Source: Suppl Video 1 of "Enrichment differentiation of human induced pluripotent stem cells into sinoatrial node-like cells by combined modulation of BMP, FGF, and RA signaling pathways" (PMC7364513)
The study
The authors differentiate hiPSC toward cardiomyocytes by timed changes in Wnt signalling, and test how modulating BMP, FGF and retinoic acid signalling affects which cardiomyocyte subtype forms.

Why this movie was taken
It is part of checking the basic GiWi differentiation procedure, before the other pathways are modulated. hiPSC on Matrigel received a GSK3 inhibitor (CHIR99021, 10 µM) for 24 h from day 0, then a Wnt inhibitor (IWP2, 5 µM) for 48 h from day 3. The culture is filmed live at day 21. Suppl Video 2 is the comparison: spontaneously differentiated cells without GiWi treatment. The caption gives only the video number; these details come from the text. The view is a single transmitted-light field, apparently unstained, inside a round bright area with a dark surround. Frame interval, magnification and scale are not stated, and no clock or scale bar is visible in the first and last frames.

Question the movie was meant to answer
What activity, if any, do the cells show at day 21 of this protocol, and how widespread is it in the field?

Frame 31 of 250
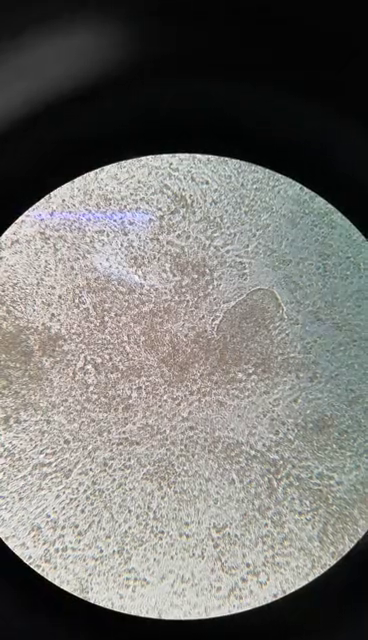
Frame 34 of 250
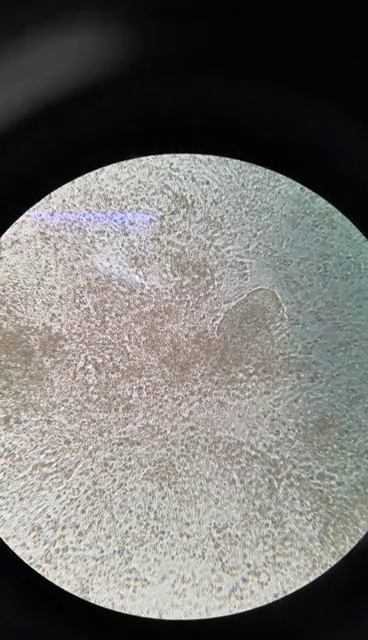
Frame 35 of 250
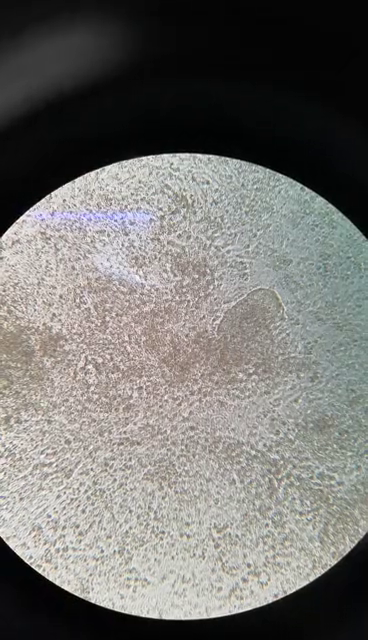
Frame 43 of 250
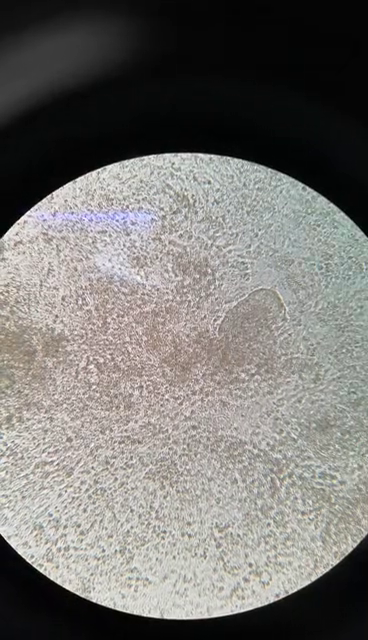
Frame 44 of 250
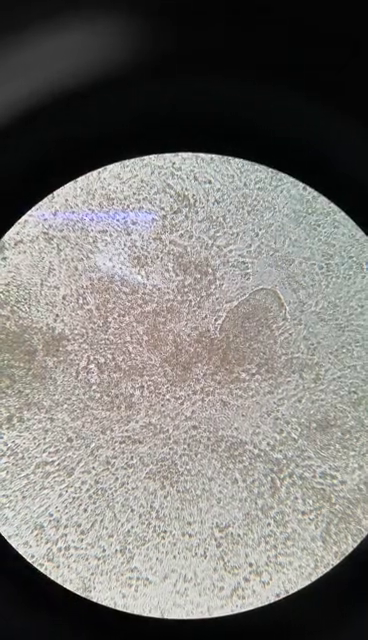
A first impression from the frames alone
Beat intervals fall into two classes, as if a faster, fairly steady pacemaker were being intermittently blocked. Seen: the noted peaks give intervals of 14, 21, 21, 13, 22, 23, 22, 15, 28, 12, 24, 11 and 12 frames. Six lie at 11-15 and seven at 21-28. None lies at 16-20, although the mean is about 18, so the mean rate describes no actual beat. Several neighbouring short and long intervals add up to almost the same total: 14+21=35, 13+22=35, 12+24=36. That is about three cycles of 11.7-12 frames, and the closing run of 11 and 12 frames has that same period. Established: when every third impulse fails after progressive conduction delay (3:2 Wenckebach block), the short interval is stretched beyond the pacemaker period and the long one is less than twice the short. The early 14/21 and 13/22 pairs have this pattern. Inference: the source may fire every 11-12 frames, with the visible muscle following 1:1, 3:2 or 2:1. The 15+28 pair fits less well and would need about four cycles or a slower source. Thirteen intervals timed to about one frame cannot prove this. Triggered extra beats after normal ones, two competing pacemakers, or re-entry could also give two classes.

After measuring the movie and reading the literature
Heart-cell sheet beats at short or doubled intervals
In one film, a sheet of lab-grown human heart muscle beats as one with pauses of two lengths, about 12 and 23 video frames; the film cannot show whether a fast pacemaker is being skipped or extra beats are being added.

The mechanism is undecided: the test that would settle it, voltage mapping over a wider area for minutes, cannot be run on this film, and the period tests that can be run are not significant. The rhythm itself is sound, though it rests on 13 intervals in one field of one culture.

I removed the hand-held drift, measured displacement in overlapping tiles and extracted the shared motion. Fourteen contractions stand far above noise. Six of 13 intervals last 11.6-14.2 frames and seven last 20.7-28.0, with none between; strong regions on both sides of the field agree. Lost frames cannot easily make the short intervals: contractions keep their width, but after a short interval they begin before the sheet has relaxed. One broad distribution would leave such a gap about 1-2% of the time, a figure that flatters a gap chosen by eye.

The first reader proposed a faster source partly blocked on its way into the sheet. In favour, long intervals average 1.88 times the short ones, and the awkward 14.2/28.0 pair is almost exactly 1:2, followed by local periods easing to 11.6, as if the source slowed briefly. The paper's own flow cytometry shows that GiWi cultures contain many cells with a nodal marker profile, so a fast source is plausible. Against it, a common period fails shuffled-order (p=0.09), class-preserving (p=0.24) and smooth-drift (p=0.10) tests, and two early pairs fit only if a separate 3:2 pattern is allowed.

The reader's proposed refutation, short-interval beats starting elsewhere, is not met: left leads right in 13 of 13 beats, and short ones cross perhaps a little more slowly. Any premature beat could do that. I also looked for small contractions in the long gaps. An average over gaps looked clean, but a stricter look flagged 31 of 364 tiles, and artificial beats added to the film were reliably found only at half normal size. That search decides nothing.

Extra beats coupled to a rhythm of about 23 frames explain the data as well: the interval after an extra beat resembles the ordinary one. An unstable or competing pacemaker is equally possible.

None of three other movies repeats the pattern. The second GiWi movie has one wandering class of interval, the pacemaker-enriched movie is regular, and the untreated one does not beat.

The paper calls this movie only 'beating' and plots mean rate, not intervals. The closest work I opened reports locked and blocked rhythms in stimulated spheroids and models. What remains new is a single spontaneous example of a familiar kind.

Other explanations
1. Basic rhythm of about 22-24 frames plus coupled extra beats (triggered or echo/re-entry), about 30%, not separable from the lead. For: coupling 11.6-14.2 is fairly fixed; intervals after an extra beat (20.7, 21.5, 28.0, 23.7) resemble uninterrupted ones (22.1, 23.6, 22.7). Against: 6 of 6 short-interval beats run in the same overall direction and reach a similar peak, which excludes only an origin on the opposite side; the r=0.91 tracking (n=4) is not required by simple reset.
2. Unstable pacemaker or competing pacemakers, about 30%. For: the other GiWi movie wanders (21-36 frames). Against: it has no two classes, and no origin shift is seen here.
3. Chance grouping of 13 draws from one broad distribution, about 8% (0.8-1.9% before allowing for post hoc choice).
4. Uneven frame timing or splice, about 2%.

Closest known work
Nearest opened: PMC12900431 (passages read): hiPSC-CM spheroids under periodic optogenetic stimulation, with parasystole models giving N:M locking, bigeminy and blocked beats. Same: grouped rhythms from interacting pacemakers. Differs: stimulated spheroids and models, not a spontaneous GiWi sheet. What is left as new: one spontaneous, unstimulated example in a plain GiWi culture, mechanism unknown.
PMC6773847 (passages): spontaneous hESC/hiPSC-CM beat-rate variability; the vast majority of Poincare plots are ellipsoid, not two classes.
PMC9583221 (passages): SAN-like/atrial composite tissue, offered as a possible model of exit block; the passages read do not report 2:1 or 3:2 following.
PMC8802108 (passages): drug-induced irregular intervals in hPSC-CM. PMC8346174 (passages): LMNA-mutant iPSC-CM arrhythmia with DADs. Both differ in cause.
Not opened, search abstract only: PMC12905712 (clinical sinoatrial Wenckebach), PMC7368005 (nodal-like hESC-CM contract faster than working type).

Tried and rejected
Rejected: dropped or duplicated frames; rhythmic motion in the untreated movie.
Not supported: fixed common period (p=0.09, 0.24) and smooth drift (p=0.10); a reversed direction for short-interval beats (0 of 6; displacement, not voltage, and lags are under a frame).
Inconclusive: hidden contractions in gaps. A gap-averaged version looked clean (median rebound 4%), but the per-gap version has 31 of 364 tiles over threshold and an injection test shows low sensitivity, so my first reading of it was too strong.
Abandoned: calibrating frame rate from Fig. 6a.
Literature: nine searches, titles and abstracts of open papers only; no report found of spontaneous two-class beating in a GiWi sheet.

